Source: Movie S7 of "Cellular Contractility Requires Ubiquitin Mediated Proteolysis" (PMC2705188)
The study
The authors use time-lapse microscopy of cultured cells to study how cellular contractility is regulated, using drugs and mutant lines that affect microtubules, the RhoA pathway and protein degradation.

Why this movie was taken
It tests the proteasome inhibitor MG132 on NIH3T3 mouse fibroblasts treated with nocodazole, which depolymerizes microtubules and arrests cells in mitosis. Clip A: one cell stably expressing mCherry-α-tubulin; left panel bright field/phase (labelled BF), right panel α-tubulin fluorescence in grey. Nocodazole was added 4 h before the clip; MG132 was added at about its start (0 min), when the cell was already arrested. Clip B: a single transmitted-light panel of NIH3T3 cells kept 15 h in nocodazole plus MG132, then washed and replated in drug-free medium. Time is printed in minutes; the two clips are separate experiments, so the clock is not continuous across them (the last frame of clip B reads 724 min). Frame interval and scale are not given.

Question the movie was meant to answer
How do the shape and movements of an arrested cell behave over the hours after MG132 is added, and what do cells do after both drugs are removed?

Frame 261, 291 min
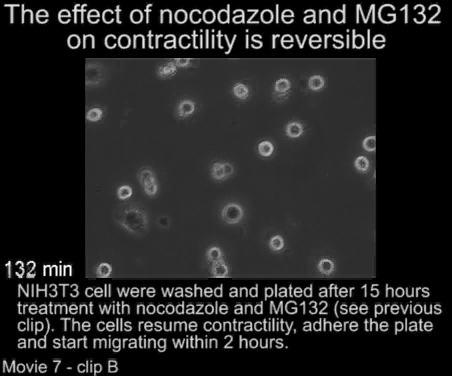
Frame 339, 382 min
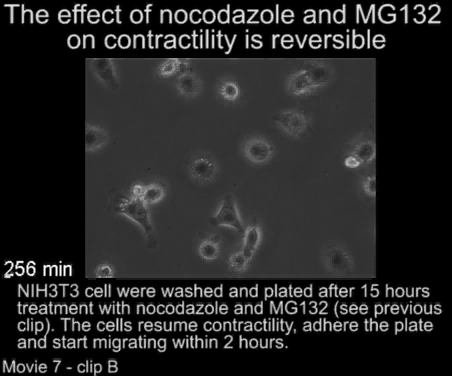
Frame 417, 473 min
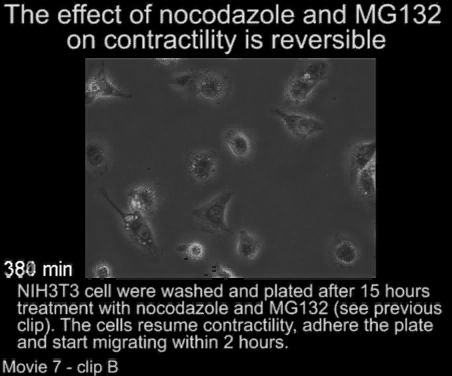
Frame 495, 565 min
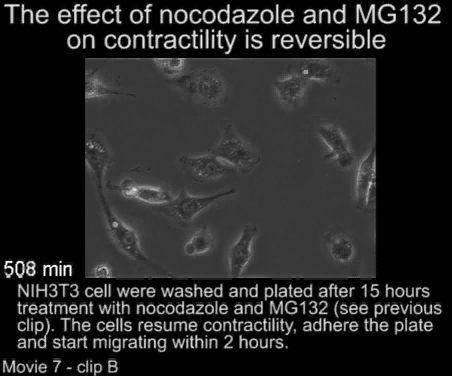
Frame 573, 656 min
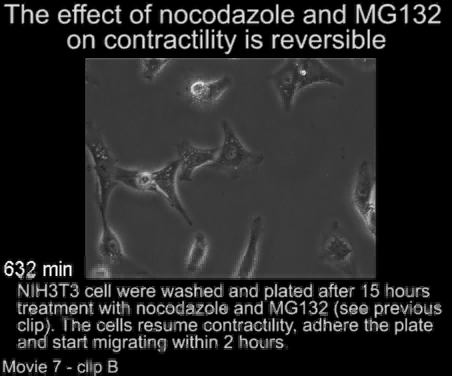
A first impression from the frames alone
Separate recovering cells may round and respread in phase. Seen: the late-spreading cell and the small restless cell are not in contact. Both are bright spheres at printed 240 min, flatter at 256, round again at 272, spread at 328, rounder at 356 and flat at 413. The cell beside the triangular cell is elongated at 240-256, round at 272 and a long spindle at 328. The granular central disc stays flat throughout. The notes treat each cell as cycling on its own schedule and do not consider synchrony. Inference: a shared cue (temperature, medium, light or a diffusible signal such as LPA or ATP acting through RhoA) could drive cells in a permissive state, while more mature adhesions resist. Chance is possible with three cells and sparse sampling, and at 380-384 min the small cell is round while the late spreader is partly flat, so phase locking is imperfect at best.

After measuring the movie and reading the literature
Separated recovering cells briefly round up together
In one field of fibroblasts recovering from two drugs, four of eleven tracked cells rounded up at about the same two moments, but the match is loose, the other cells did not join, and chance is not excluded.

The test that would settle this, a second washout field with temperature and focus logs, is not available, and the held-out test on this field came out weak. So the shared timing is partly seen and its cause is unknown.

After nocodazole and MG132 are washed out, some fibroblasts flatten, return to spheres and flatten again. These are real shape changes: the late spreader goes from ring to broad disc at about 250 min and back to a ring within one sampled step at about 264 min. The small restless cell and the corner cell round at nearly the same time. With a left-edge cell, 4 of 11 tracked objects round at 262-265 min and the same four at 343-349 min; other cells able to round did not join. Changing thresholds removes one of the four from the first cluster.

The statistics are mixed. For: the reader's three cells correlate at 0.21 (p=0.025), mainly late spreader with restless cell (0.45); coincident event pairs exceed shifted data, 29 against 16; a tracking-free field test at 232-330 min survives correction over windows with p=0.02-0.05. Against: the late spreader and corner cell do not correlate; the left-edge cell, held out from the first reader's choice, matches the three in 7 of 15 comparisons, p=0.05-0.13 across thresholds, although its trace follows the late spreader at r=0.58; the excess vanishes without the three chosen cells; the whole clip shows none (p=0.12). At 356 min the restless cell is flatter while the late spreader rounds. The restless and corner cells are close neighbours.

Debris, a refractile body and non-cycling cells argue against focus, codec or missing time for the first episode. Codec refreshes lie near the later clusters, so timing there is less certain.

Chance among independently cycling cells is the best single explanation (about 0.6). A physical disturbance (about 0.22) or cell-to-cell signal (about 0.08) is untested; no RhoA, calcium or temperature data exist here.

The paper says washed cells resume contractility and attach; the passages read and the figures opened (1, 6, 7, Table 3) show no synchrony. Reversible spreading of single cells is known and described as asynchronous (PMC6310885); synchrony without contact is reported for spheroids (PMC13738475). Three other movies could not test it.

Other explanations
1. Shared physical disturbance (temperature, stage, light, CO2) acting on permissive cells: about 0.22. For: lag 0 across the field. Against: 4 of 8 and 5 of 9 cells able to round did not do so in clusters 1 and 2 apart from the named four (V, D, W, P; then T, V, U, D, W, P with R just below or above threshold). A permissive state would be needed to explain that and is untested. No logs; Methods give a temperature/CO2-controlled incubator and motorised stage.
2. Diffusible or mechanical coupling: about 0.08. For: S1P/LPA contract fibroblasts (abstract PMC8191289). Against: nothing measured; 3-4 min sampling cannot show a travelling wave.
3. Imaging artefact as the main cause: about 0.1. Focus: debris is steady apart from dips about every 24 min and a refractile body stays 156-174 through 233-336 min, while L changes outline. Codec: blocky frames 333, 347, 363, 377, 393 explain the debris dips; L is round at 345, before the 347 refresh, but 377 and 393 lie close to the later two clusters, so timing there is less sure. Missing time: change in non-cycling cells is 1.07 times the median at 343-345 and 1.05 at 393-395; 1.47 at 375-377, a codec frame, so a gap there is not excluded.

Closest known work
Nearest opened: PMC6310885 (by keyword): without microtubules spreading is sometimes reversible, a cell returning to round and spreading again; spreading is asynchronous at population level. Same: round/respread cycles. Differs: nocodazole present, no MG132 washout, no shared timing. What would be new is only the shared timing of separate single cells, which is not established here.
PMC13738475 (opened, abstract-level text only): fibroblast spheroids in collagen synchronise force oscillations (about 30 min) over about 2 mm without direct contact. Differs: spheroids in a 3D matrix, not single cells on a dish.
PMC8191289 (not opened, abstract only): S1P/LPA-induced fibroblast contraction, a lead only.
PMC3653915 (not opened, abstract only): contraction cycles linked to calcium oscillations in myofibroblasts.
PMC2705188 is the source.

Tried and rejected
Strict phase locking of three cells: rejected (L-S r=-0.01; L-S and R-S event matches not significant). Field-wide synchrony over the whole clip: not supported. Held-out E event test: borderline to negative. Cells E, T, V, U, D, W, P, M without L, R, S: no excess. Focus as the whole cause, codec refresh for the 264 event, hidden time gap at 343-345 and 393-395: rejected. Common stage drift: none seen by eye in the waypoints. U events at 256-265 come from a bright neighbour and are not evidence. Correlations of six or more cells are discounted for trend and contact.
Tests that could not be run: temperature, focus and stage logs; RhoA or calcium sensors; perfusion; a second washout field.

